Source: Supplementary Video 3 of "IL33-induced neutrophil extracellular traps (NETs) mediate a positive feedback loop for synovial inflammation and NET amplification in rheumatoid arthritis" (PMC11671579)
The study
The authors ask what makes neutrophils release neutrophil extracellular traps (NETs, webs of DNA and granule proteins) in the joints of people with rheumatoid arthritis, and test the cytokine IL-33 as a possible trigger.

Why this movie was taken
It is one of three live recordings, of neutrophils given IL-33, PBS or PMA. This one is PMA, a chemical that activates neutrophils (40 nM in the paper's other assays; the dose for this movie is not stated). The neutrophils were isolated from human blood; the text links the movies to cells from rheumatoid arthritis patients. Grey is the transmitted-light image. Green is SYTOX Green, a DNA dye in the medium that does not enter intact cells; the authors use it to label dying cells and NETs. Single field, one image every 2 min; the clock at top left starts at zero and appears to end at about 1 h 56 min (small print, hard to read). Scale bar 100 µm.

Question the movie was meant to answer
Do neutrophils given PMA change in appearance or in DNA staining over time, and if so, when and in how many cells?

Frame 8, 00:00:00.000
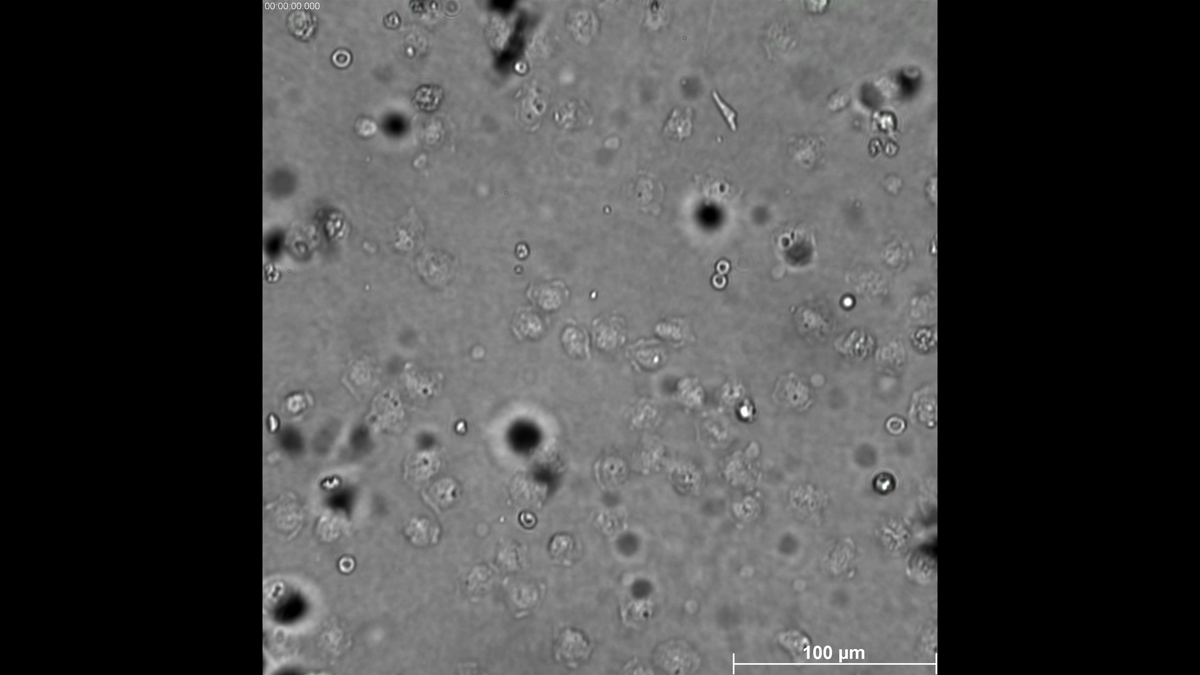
Neutrophils are short-lived blood leukocytes with a lobed, tightly packed nucleus and granules loaded with proteases and myeloperoxidase. They normally crawl, engulf microbes and degranulate, but they can also expel their chromatin as NETs. PMA bypasses surface receptors and activates protein kinase C directly. In other work this drives the NADPH oxidase, and the oxidants help release granule elastase and myeloperoxidase, which move to the nucleus and loosen chromatin until the nuclear envelope and then the plasma membrane fail, usually over a few hours. SYTOX Green probes that last barrier: it reports DNA only once the membrane is breached or the DNA is outside, so it cannot by itself separate a NET from other lytic death.

At clock zero the cells have essentially no SYTOX signal, so nearly all membranes still exclude the dye. Many cells have already settled and spread to roughly 15–20 µm, with a granular centre inside a thin, ruffled margin, which shows an active actin cortex. Adhesion to the dish or early PMA action could explain this spreading, since the time since PMA addition is not given. A few cells remain compact and rounder. The small, smooth rings are probably leftover red cells. Nuclear lobes are not clearly resolved, so chromatin state cannot be judged yet.

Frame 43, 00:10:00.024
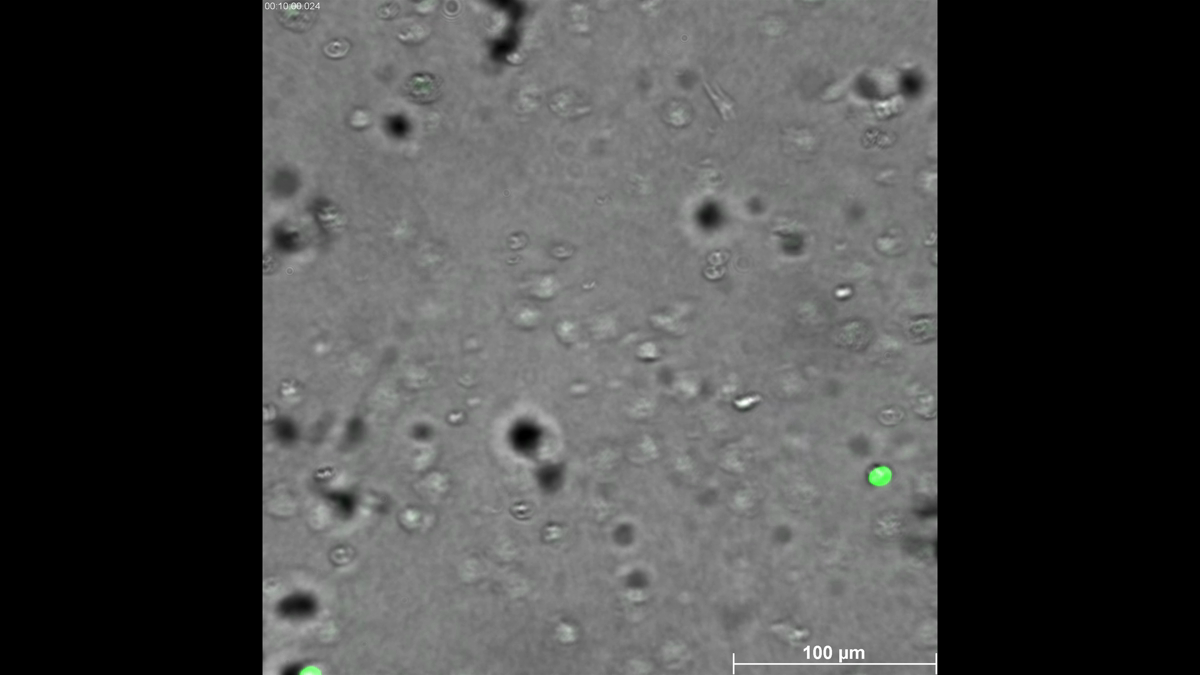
Two cells have lost their barrier to SYTOX Green, while most of the population still largely excludes it. One is the small, dense, already rounded cell near the right edge. It is strongly stained by about 2 min and then stays compact, about 10–11 µm across, with no spreading halo or strands. Staining this early, in a cell that was already condensed, suggests a membrane damaged during isolation rather than PMA-driven NET release, which in other live imaging comes after about 90 min (PMC5529471).

The other cell is cut by the lower left margin and enters as the whole field drifts upward. Its rim is already faintly stained at clock zero, so the moment it lost its barrier cannot be read. That faint signal also suggests the dye was present from the start, so the dark cells at clock zero were probably intact.

A granular cell at the upper left gains a faint signal from about 4–6 min, and other cell centres show a still weaker tint; slight dye entry or autofluorescence could explain either. The spread margins fade with focus drift, so retraction cannot be judged.

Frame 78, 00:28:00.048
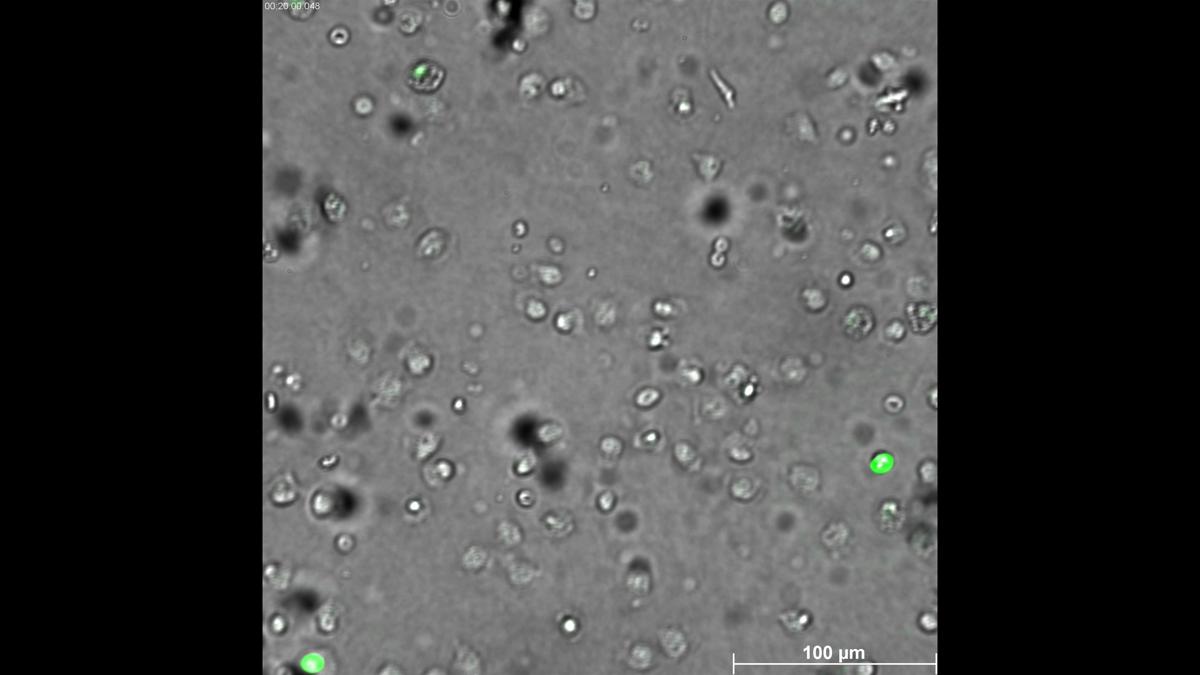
PMA-treated neutrophils are pulling in their spread margins and rounding up before most of them leak. By 20 min on the movie's own clock, cells followed individually through the mid-field have lost most of the thin, ruffled skirt they had at clock zero and have become narrower and refractile. Compact refractile bodies across the field roughly double, from about 45 to 100. Focus softened to 10 min and then recovered, but it is no sharper at 20 min than at clock zero, so the rounding is real. PBS-treated cells in the companion movie are still spread and irregular at 20 min, which ties it to PMA. In other work, neutrophils round up just before their nuclei decondense, as elastase degrades actin (PMC4471680); actin loss is a guess here.

SYTOX Green is still strong only in the two early cells, both about 11 µm wide without strands. In the granular upper-left cell the signal rises steadily, most clearly from 12 min, and gathers into an off-centre spot roughly 5 µm across while the outline persists. That favours dye reaching DNA over autofluorescence alone. Other coarsely granular cells near the right edge show only faint speckles; these could be eosinophils, whose granules autofluoresce.

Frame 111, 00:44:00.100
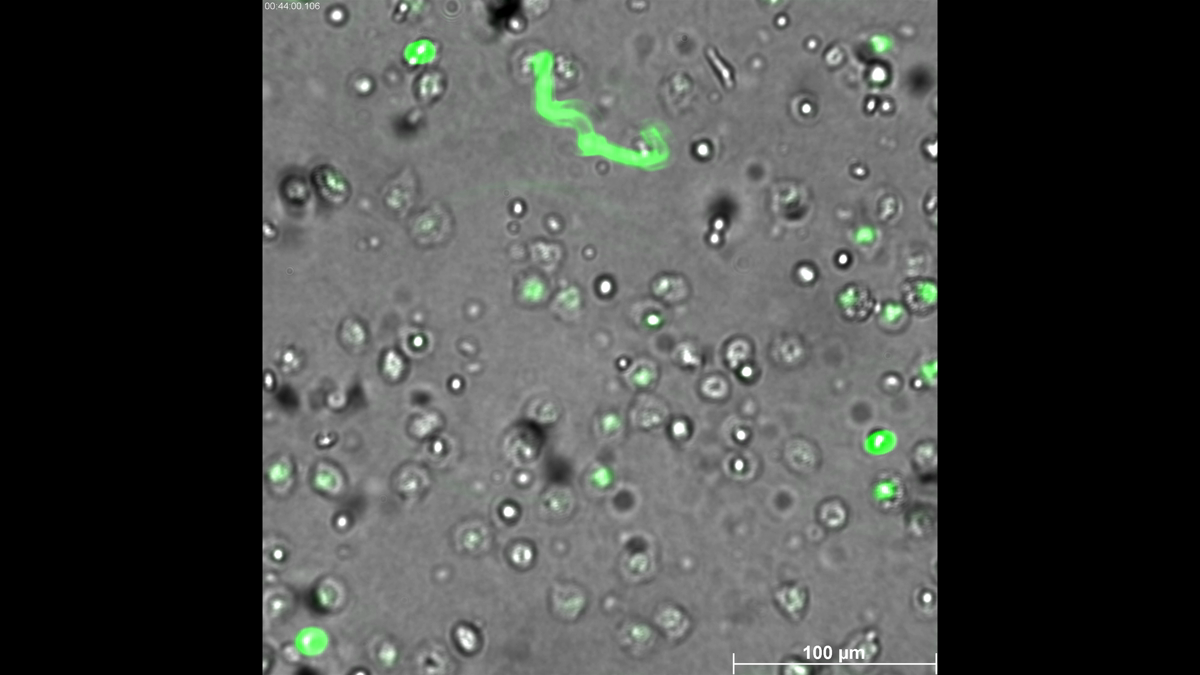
PMA-treated neutrophils finish rounding, and some then swell and start to leak. By 26–28 min many are compact and refractile with only remnants of a spread margin, including one cornered cell that rounded between 20 and 26 min, and few carry SYTOX signal. There are no images between 28 and 42 min. By 42–44 min roughly 15 to 20 of about 100 cells have clear central staining, so most of this leak began in the gap. Many of these cells are now wider and pale, with soft, diffuse DNA signal inside a pale rim; probably the cortex has given way and chromatin has loosened without spilling out, consistent with early NETosis or another lytic death.

The two early leaky cells widen too, from about 11 to 14–15 µm, so damaged cells can still swell slowly, though brightening may exaggerate this. The granular upper-left cell now has a stained body about 14 µm wide, and granular cells on the right have bright central patches, so autofluorescence alone no longer explains their signal.

Stained material also floats past. The circular outline at the left margin at 26 min, about 130 µm wide by 28, is probably a strongly defocused floating body; the PBS movie shows similar rings. A ropey strand about 100 µm long lies among the upper cells by 42 min. It resembles extracellular DNA, but its source is unseen.

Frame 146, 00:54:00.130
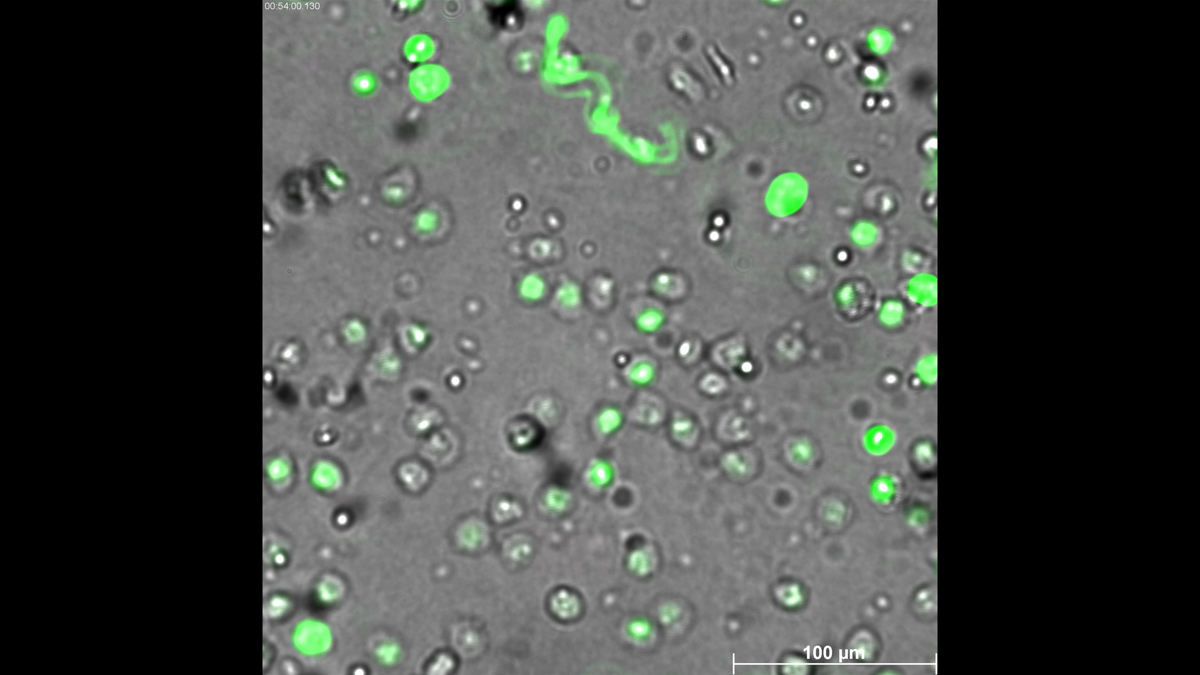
PMA-treated neutrophils are now losing their membrane barrier in a wave: stained cells have roughly doubled since 44 min, to about 40. They do so in two ways. In most, DNA signal rises slowly over several minutes and stays central within a pale rim, so dye seems to enter gradually while chromatin remains confined. A few flip within one 2 min interval: cells at the right edge by 46 min, upper right by 52 and upper left by 54 become bright, smooth ovals about 20 µm wide, filling their former outlines. That fits chromatin that had already decondensed and mixed with cytoplasm before the membrane ruptured, as in PMA-driven NETosis elsewhere, though saturation could hide a smaller nucleus.

Several compact, refractile cells turn pale and granular, some gaining stain while refractile neighbours stay sharp; probably they swell as cortical tension fails.

The strand shifts and opens into loops without a visible source cell, as a loosely tethered DNA web would. None of the newly stained cells clearly throws out strands.

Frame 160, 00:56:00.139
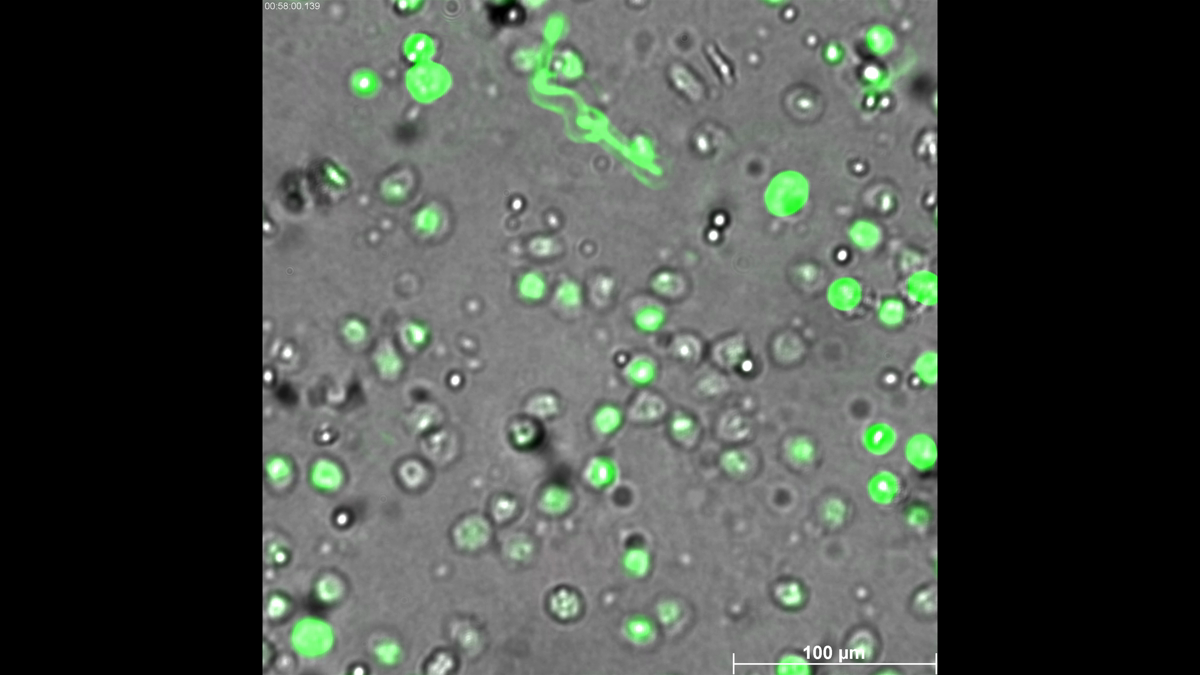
Between 54 and 58 min on the movie's clock, more PMA-treated cells rupture abruptly. One at the right edge is barely stained at 56 min and a bright, smooth disc by 58, and another at the bottom edge also turns bright. The coarsely granular cell on the right, possibly an eosinophil, goes from a patchy stained centre to a disc about 16 µm wide with granules left beside it. Its DNA probably swelled as the last barriers failed, so slow dye entry can precede the sudden flip.

Mid-field, a compact refractile cell relaxes into a wider, pale body, and a neighbour loses its lobed texture with little SYTOX signal. That fits chromatin loosening before rupture, although swelling alone could blur the lobes.

Faint DNA at the right edge at 54 min appears as a loose veil farther in by 56 and lies against small refractile cells by 58, supporting drift and snagging as the origin of the strands. The earlier bright ovals remain intact, so rupture has not yet meant visible dispersal.

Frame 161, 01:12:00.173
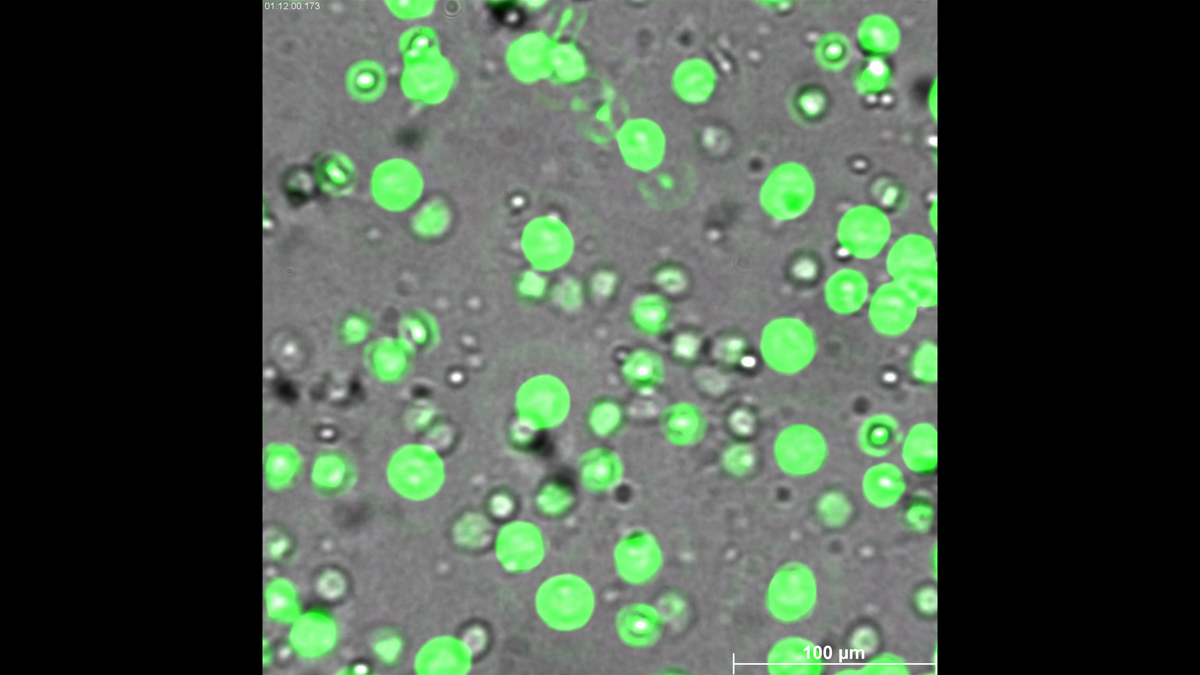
PMA-treated neutrophils have released swollen chromatin in large numbers: between 58 and 72 min on the movie's clock, bright smooth discs rise from fewer than 10 to nearly 30. No images cover those 14 min, so the speed and order of these conversions are unseen. Several cells that had excluded most dye, including a lobed, refractile one near the bottom, have gone from about 16 µm to discs 25–28 µm across. The earlier oval at the upper right also widens, from about 22 to 27 µm. These discs outgrow the original cells, so the DNA has probably decondensed, filled the cell and kept swelling after rupture, as in PMA-driven NETosis elsewhere, where chromatin swelling itself breaks the membrane (PMC6138659). Osmotic swelling, saturation and the softer focus at 72 min may add to the size.

Central slow staining need not be a required step, since cells nearly dark at 58 min are discs by 72, but a brief leaky stage could be hidden in the gap. Other stained cells stay small and compact, perhaps slower or dying differently, and a minority still largely exclude dye.

The ropey strand has faded into fragments and faint loops, through dispersal, drift or lost focus. The discs keep smooth edges, so this chromatin lies in coherent clouds rather than visible strands.

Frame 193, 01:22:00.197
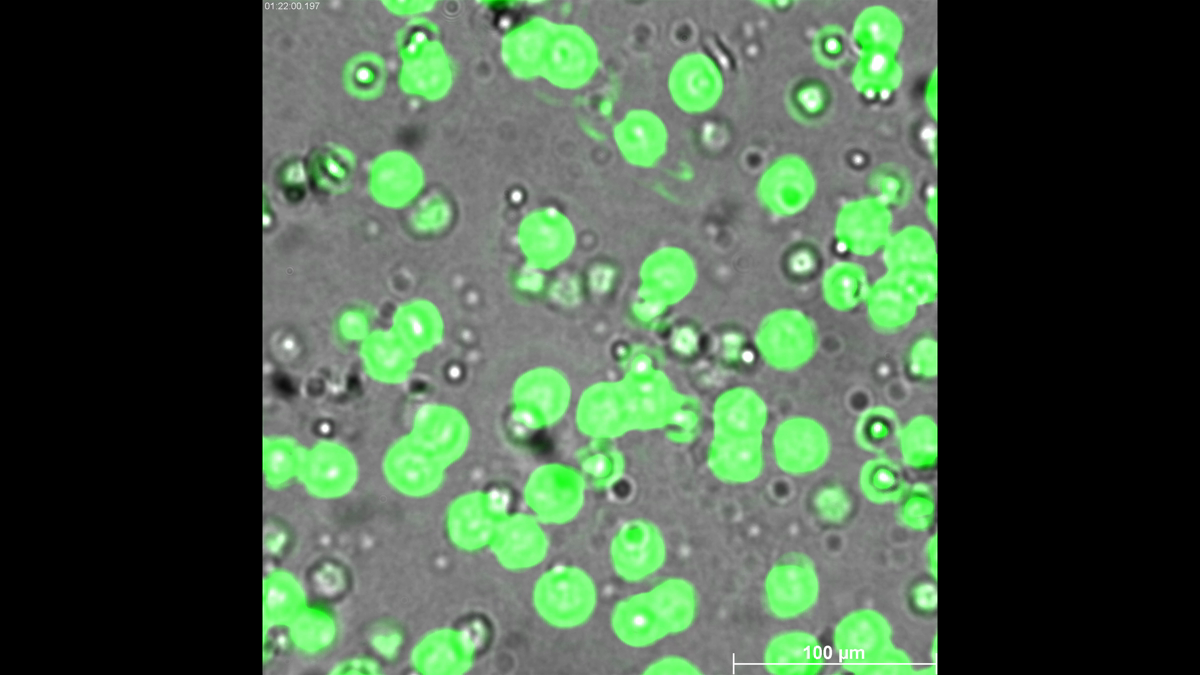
The PMA-treated neutrophils keep converting to swollen chromatin clouds, from nearly 30 discs at 72 min to roughly 45 at 82. A conversion takes about 2–4 min, but cells enter it at different times. A compact stained cell mid-field swells from about 16 to 28 µm between 72 and 76 min, so at least some "small, compact" cells were simply slower. Its pale, barely stained neighbour becomes a disc by 78 min, and two more pale cells farther toward the lower left convert by 80–82. Focus barely changes meanwhile, so this swelling is real.

After this burst most isolated discs hold near 28 µm, widening only slightly. Chromatin swelling probably approaches equilibrium, or residual membrane and cytoskeleton restrain it. Touching discs merge in outline, though overlap alone could explain that, and none visibly sends out strands.

Other cells change little: three dim mid-field cells beside new discs, and haloed cells at the upper left and right. The haloed cells are hard to read, because a refractile body hides their centre and part of their SYTOX signal lies in a ring 20 µm or more across, as a cell out of focus would give. Clustered conversions could reflect local signalling, but the unresponsive neighbours make that uncertain.

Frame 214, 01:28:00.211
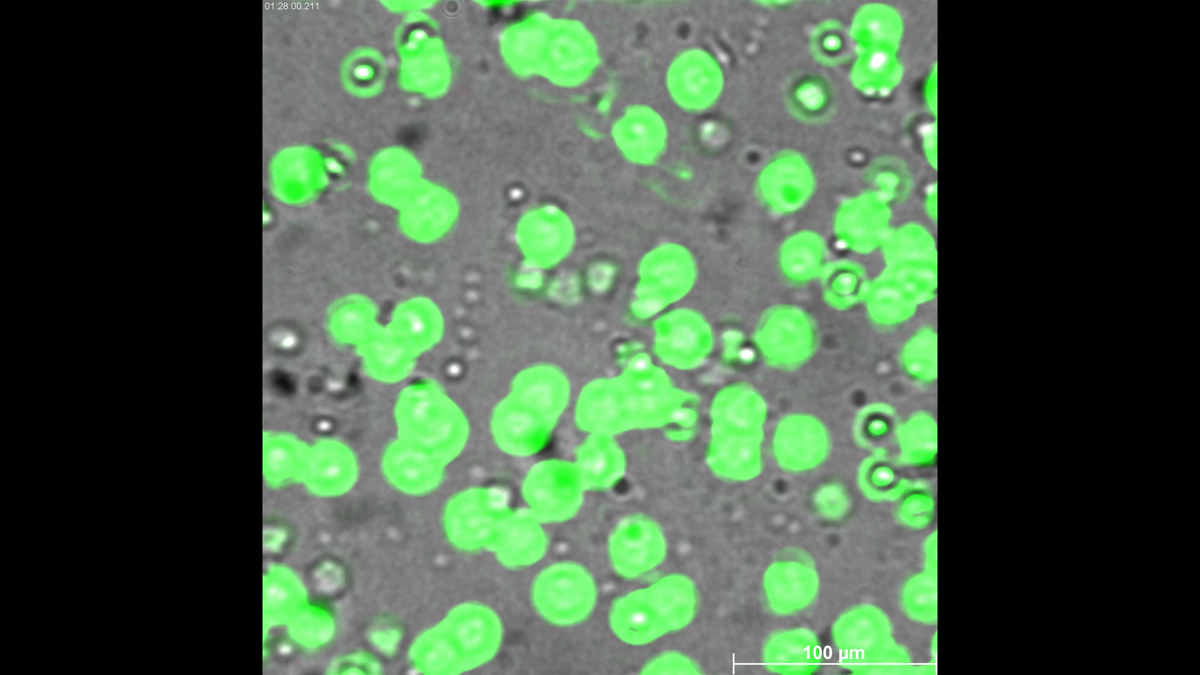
PMA-treated neutrophils are still rupturing into swollen chromatin clouds at an undiminished pace: about ten more convert in 6 min, bringing the discs to roughly 55. Their timing differs. A pale-rimmed cell touching a disc at the upper left becomes a 27 µm disc within 2 min, whereas a cell with a small stained centre farther down on the left, and a dim mid-field one, swell over about 4 min. The slower cases probably show confined chromatin expanding as the remaining barriers yield.

A haloed cell with a stained centre below the mid-field cluster also becomes a disc by 86–88 min, so that appearance is not always a stable end state. Other haloed cells and the three dim mid-field cells still barely change. At the far upper left, one of two touching cells flips between 86 and 88 while its partner does not, which favours each cell's own timing over contact-driven spread. Older discs hold their size and extend no clear strands.

